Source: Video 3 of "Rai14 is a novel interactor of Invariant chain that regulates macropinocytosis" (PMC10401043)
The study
The authors look for binding partners of Invariant chain, the chaperone of MHC class II molecules, and examine the candidate Rai14, a poorly characterised ankyrin-repeat protein. They use MelJuSo cells, a human melanoma line serving as a model antigen-presenting cell, and mouse dendritic cells, and study uptake and cell migration.

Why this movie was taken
To follow Rai14 and MHC II together in a living cell during uptake of an antibody against MHC II. The MelJuSo cells were transfected with Rai14-GFP; no knockdown is mentioned. Alexa 647-labelled antibody to HLA-DR (L243, a human MHC II molecule) was added to the medium immediately before imaging. Left panel: Rai14-GFP, grey. Middle: MHC II antibody, grey. Right: merge, Rai14 green, MHC II red, overlap yellow. The white circle is the authors' marked region of interest. Spinning disk confocal, one frame per second, 51 frames; the printed clock runs 00:00 to 00:50 (min:s). No scale bar is visible.

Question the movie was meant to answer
Where are Rai14 and MHC II relative to each other at the cell membrane, and what happens over time to the membrane in the circled region?

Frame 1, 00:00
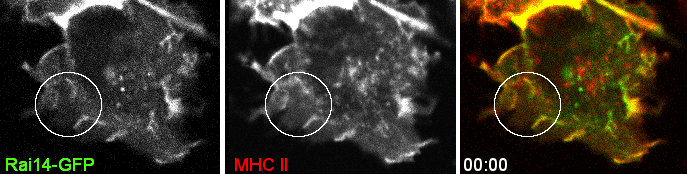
MelJuSo cells load HLA-DR with peptide in late endosomal compartments and deliver it to the plasma membrane, from which some is taken back in. Because L243 was added to the medium of living cells, it reports the HLA-DR it could reach at the surface plus whatever has since been internalised, not the whole intracellular store. Rai14 lies on the cytosolic side; other work links it to cortical actin and to bending membrane. The experiment asks whether Rai14 marks the membrane folds that carry MHC II and what becomes of them.

The cell already has a folded, probably ruffling edge. Rai14 and MHC II coincide along short ridges at its margin, in curved folds within the circle, and most strongly at the apparent contact with its neighbour, where stacked membranes would raise both signals. The overlap is partial: at one bright marginal patch Rai14 is enriched on the cell-facing side while MHC II reaches further out, although a small delay between channels could contribute. Over the cell body, MHC II patches mostly lack Rai14, and a few compact Rai14 spots lack MHC II. Those MHC II patches may be early endosomes or surface folds; one frame cannot separate them, nor show uptake.

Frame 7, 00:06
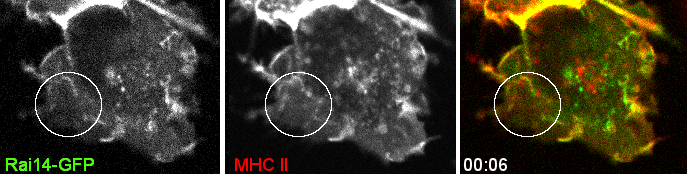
The cell is remodelling its edge within seconds, as expected of actin-driven ruffles, while Rai14 stays on the folds that remain. Inside the circle, the curved folds lose contrast and the short ridge at the cell-facing border fades over the first few seconds. By 00:06 a more even sheet of MHC II remains, with Rai14 and MHC II still together along the fold nearest the cell body. The folds could have flattened back into the lamella, moved out of the confocal plane or begun to close. No enclosed vesicle can be followed inward, so uptake is not shown.

Just outside the circle, a thin marginal ridge broadens into a curved fold carrying both proteins, probably a ruffle tilting or folding back. The compact Rai14 spots over the cell body barely move and still lack MHC II, so they are unlikely to be fresh carriers of labelled MHC II; they may be stable actin-associated or adhesion structures, or aggregates of the expressed protein.

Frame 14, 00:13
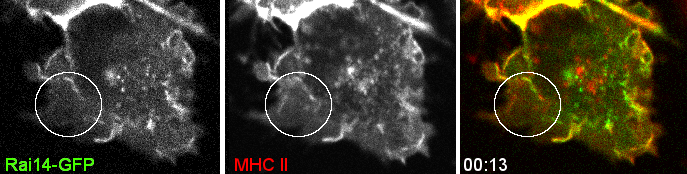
The cell keeps gathering and folding its edge, and on the margin opposite the circle Rai14 follows the membrane as it is reshaped. The broad patch there, rich in both proteins, narrows over about seven seconds into a thin oblique ridge, as a ruffle might when it folds or retracts. Rai14 stays enriched on its cell-facing side throughout, so a delay between channels is now a less likely cause of that offset. Farther along this margin, Rai14 and MHC II increasingly outline a small dark gap, probably a curved fold or cup seen in cross-section. Nearer the cell body, a small hollow ring carrying both proteins compacts into a solid patch. It could be a closing cup or a fold collapsing or leaving focus; nothing is seen detaching and moving inward.

In the circle, the inner fold persists as a clearer line with both proteins, but on the outer sheet the two part company. Rai14 is almost gone from the fading fold by about 00:07, while a weak MHC II ridge stays at the same place and sharpens again from about 00:12, still with little Rai14. The membrane there can probably be ridged with little Rai14 attached, although so weak a signal lies close to the noise. Just outside, a thin process swells into a bulb-like tip.

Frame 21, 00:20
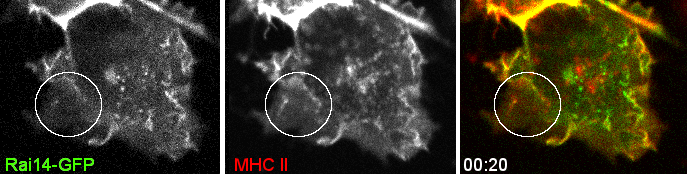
The cell is collapsing one protrusion while refolding membrane nearby, with Rai14 and MHC II staying together on the reshaped folds. Just outside the circle, the bulb-tipped process holds its rounded shape until about 00:16, then crumples within roughly two seconds into a pointed, creased tip. The arched fold behind it shortens into thicker ridges carrying both proteins. Probably its actin support or internal pressure gave way and slack membrane buckled, although tilting through the confocal plane could look similar.

In the circle, MHC II gathers into a short, brighter ridge on the outer sheet. Rai14 starts to return to it from about 00:15 but stays low relative to MHC II, while the inner fold keeps both proteins. This is local refolding; no closed vesicle is seen.

The compact patch nearer the cell body, earlier a possible closing cup, now draws out into a thin ridge, which favours a surface fold over a sealed compartment. On the far margin, the dark gap narrows as its walls come together, by closure or flattening. The compact Rai14 spots persist.

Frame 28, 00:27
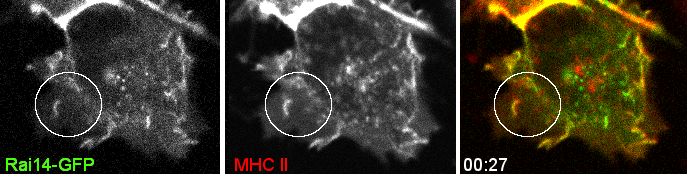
The cell is building a curved fold inside the circle, the kind of structure that could become a macropinocytic cup. The short MHC II ridge brightens and bends into a crescent by about 00:25, its concave side toward the cell body, then holds that shape. Rai14, faint along it at 00:20, becomes clear from about 00:23. Stacking of two membrane layers would raise both signals alike, but Rai14 rises faster: its signal relative to MHC II goes from about 0.4 to about 0.65, while a steady marginal fold nearby shows no such rise. Rai14 is therefore probably being added to this membrane as it bends; whether curvature or local actin brings it is not shown. The crescent is still open, and the older inner fold breaks into shorter pieces.

Elsewhere folds turn over rather than moving inward. Nearer the cell body, the Rai14 patch briefly shows a hollow base around 00:22, then flattens into a narrow bar within about two seconds, as a cup or loop might when its walls meet; closure is not resolved. On the far margin, the oblique Rai14 ridge shrinks into a compact patch from 00:24, probably by disassembly or tilting out of focus.

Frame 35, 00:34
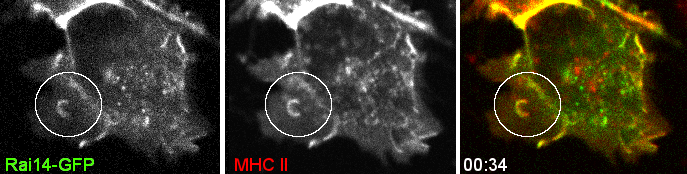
The fold in the circle is curling into an open cup, which is how a macropinocytic cup would look in cross-section. A shallow crescent at 00:27 hooks at one end by about 00:29, and by 00:32 to 00:34 its arms have bent round into a C whose mouth still faces the cell body. Rai14 follows the curve with MHC II but unevenly: relative to MHC II it is strong along the older back of the C and clearly weaker at the advancing tips, at roughly two thirds or less of the level at the back. The newest part of the arms may therefore fold before much Rai14 arrives, although a sub-second delay between channels on moving tips could account for part of this. Actin polymerising along the rim probably extends the arms, but a ruffle curling through the focal plane could look similar. The gap remains, so uptake is still not shown.

The inner fold regains a more continuous line of both proteins. Just outside the circle, the crumpled process smooths into a thin sheet, so its folding was reversible. On the far margin, the compact Rai14 patch disperses into a diffuse cluster, favouring disassembly or unfolding there.

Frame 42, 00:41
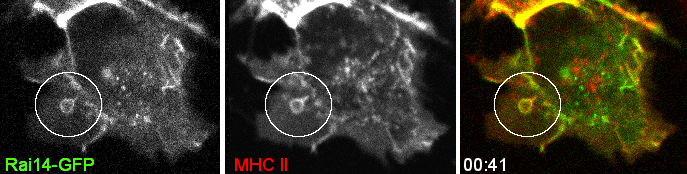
The cell has closed the cup in the circle into a ring, the cross-section expected of a forming macropinosome. The arms of the C extend toward each other and nearly meet by 00:36, and by 00:38 no gap can be resolved, so closure takes only a few seconds after the slower build-up of the crescent. MHC II bridges the mouth first; Rai14 lags at the closing lips, then lines the whole ring by 00:38 and strengthens relative to MHC II by 00:41, so it is not shed at apparent closure. From about 00:39 the ring becomes angular, and by 00:40 a short tail carrying both proteins points toward the cell body from near the former mouth. It may be membrane left where the lips met, a remaining link to the surface, or a tubule starting to form. One plane cannot show whether the top and bottom are sealed. In other cells, ruffles can appear to close and still fall back to the plasma membrane (PMC8355319), so fission is unproven.

The inner fold breaks into MHC II patches while Rai14 persists on part of it, and beside it a small hooked fold with both proteins appears by about 00:40. Along the far margin, new branching ridges carry both proteins, so ruffling continues there.

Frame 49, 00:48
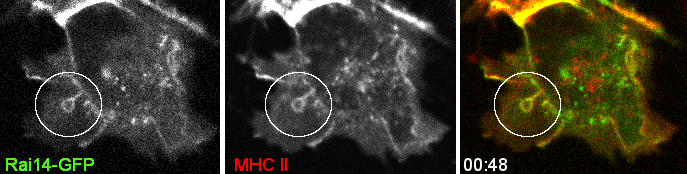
The ring in the circle stays put while its tail shoots out and locks onto a neighbouring fold, so the cell is reshaping this compartment rather than visibly carrying it inward. The tail grows toward the cell body within a second or two of 00:41, meets the remnants of the inner fold by about 00:43, and then keeps its length, while the ring is drawn into a teardrop pointing along it. Rai14 and MHC II line both parts, in a nearly constant ratio, so Rai14 is not lost after apparent closure. The growth makes a mere scrap of lip membrane less likely. Meeting a surface fold within five seconds of apparent closure suits a neck or zipped fold still joined to the surface, but tubules can also grow directly from unclosed cups in macrophages (PMC8203412). One plane cannot separate these, and fission remains unproven.

The sheet around the circle is spreading outward at the same time, by about half a ring diameter along its free edge, and it advances around the nearby pointed process, whose tip disappears. On its other side, a bright ridge carrying both proteins strengthens along the margin from about 00:45, probably a new ruffle. On the far margin, the branching Rai14 ridges fade into a more diffuse band, as folds there disassemble or flatten. The compact Rai14 spots persist.

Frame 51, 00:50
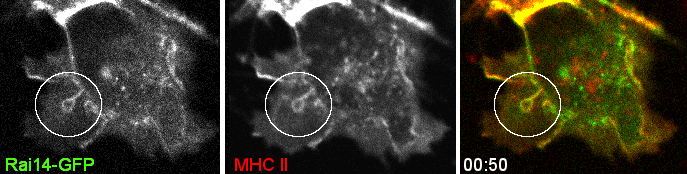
The cell keeps the ring and tail in the circle almost unchanged over these last two seconds, extending a standstill in tail length that began at about 00:43 after the fast closure and tail growth. The teardrop ring stays in the peripheral sheet with its tail still reaching the inner fold, and Rai14 and MHC II still line both; Rai14 is now about as strong relative to MHC II on the side that closed last as on the older side. Rai14 has therefore stayed on this membrane for about 12 seconds after the ring appeared closed. The persistent link suits a tubule or a neck equally well, and the movie ends without showing fission or inward transport.

Beside the tail, the small hooked fold carrying both proteins that appeared about ten seconds ago persists without closing, so it may be a stalled cup or simply a standing fold. Over the cell body, Rai14 spots and MHC II patches remain largely separate. Rai14 thus accompanies MHC II on folding surface membrane and through apparent cup closure; whether it drives either step would need a comparison such as knockdown.

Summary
MelJuSo cells continually fold and flatten their surface, probably through actin, and HLA-DR labelled from outside travels with that membrane while Rai14 lies on its cytosolic face. From 00:00 to 00:13 folds in the circle fade, Rai14 almost disappears from the outer one and a weak MHC II ridge remains, while the opposite margin gathers ridges carrying both proteins. Just outside the circle, a bulb-tipped process crumples at about 00:16 to 00:18, then smooths into a sheet. Most folds turn over like this without yielding a visible vesicle. The circled sheet behaves differently: the MHC II ridge sharpens from about 00:12, bends into a crescent with clear Rai14 by 00:25, curls into a C by 00:34 and appears as a closed ring by 00:38. From 00:40 a tail grows toward the cell body and meets an inner fold by about 00:43; ring and tail then hold to 00:50 while the surrounding sheet spreads. This sequence fits a macropinocytic cup closing, which would take in fluid and surface HLA-DR together. Inward transport is not seen.

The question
The movie answers this partly. Rai14 and MHC II coincide on ridges, folds and cell edges in most places (00:00, 00:13), but Rai14 spots and MHC II patches over the cell body stay largely separate. In the circle, membrane carrying both proteins goes from crescent (00:27) through an open C (00:34) to a ring (00:38 to 00:41), then gains a tail (00:40 to 00:43) that persists to 00:50. Rai14 is weaker at the closing lips than at the back of the C and evens out around the ring afterwards. Apparent closure in one plane is clear; sealing above and below, fission and uptake are not. Resolution cannot show direct binding, and without knockdown or a membrane control, Rai14's role remains open.

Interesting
1. The ring grows a tail two seconds after apparent closure, and the tail meets a surface fold within about three more. It could be an unsealed neck or zipped fold, a tubule drawn from an unclosed cup, as described in macrophages (PMC8203412), or a recycling tubule returning HLA-DR to the surface. In the authors' control movie of PtdIns(4,5)P2, a similar ring carries a stalk while both are still rich in that plasma membrane lipid, which leans toward the first. The growth is clear, its identity uncertain. Fast volumetric imaging with fluid-phase dextran, then washing or quenching outside dye, would distinguish them.

2. Rai14 joins the ridge after MHC II marks it: its signal relative to MHC II rises from about 0.4 at 00:20 to 0.65 in the crescent and about 0.9 in the ring, while a marginal fold stays near 0.8. Rai14 may be recruited to membrane that is already curved, filling the lips last. The rise is fairly certain in this one cup; the tip pattern is less so, because a delay between channels could add to it. A membrane dye and an actin reporter, with Rai14-to-membrane ratios over many cups, would test it.

3. Compact Rai14 spots over the cell body barely move and lack MHC II while the edge turns over. They may be a stable actin- or adhesion-associated pool, or overexpression aggregates. Their persistence is fairly certain, their identity unknown. Endogenous tagging, photobleaching recovery, and paxillin and actin co-imaging would help.

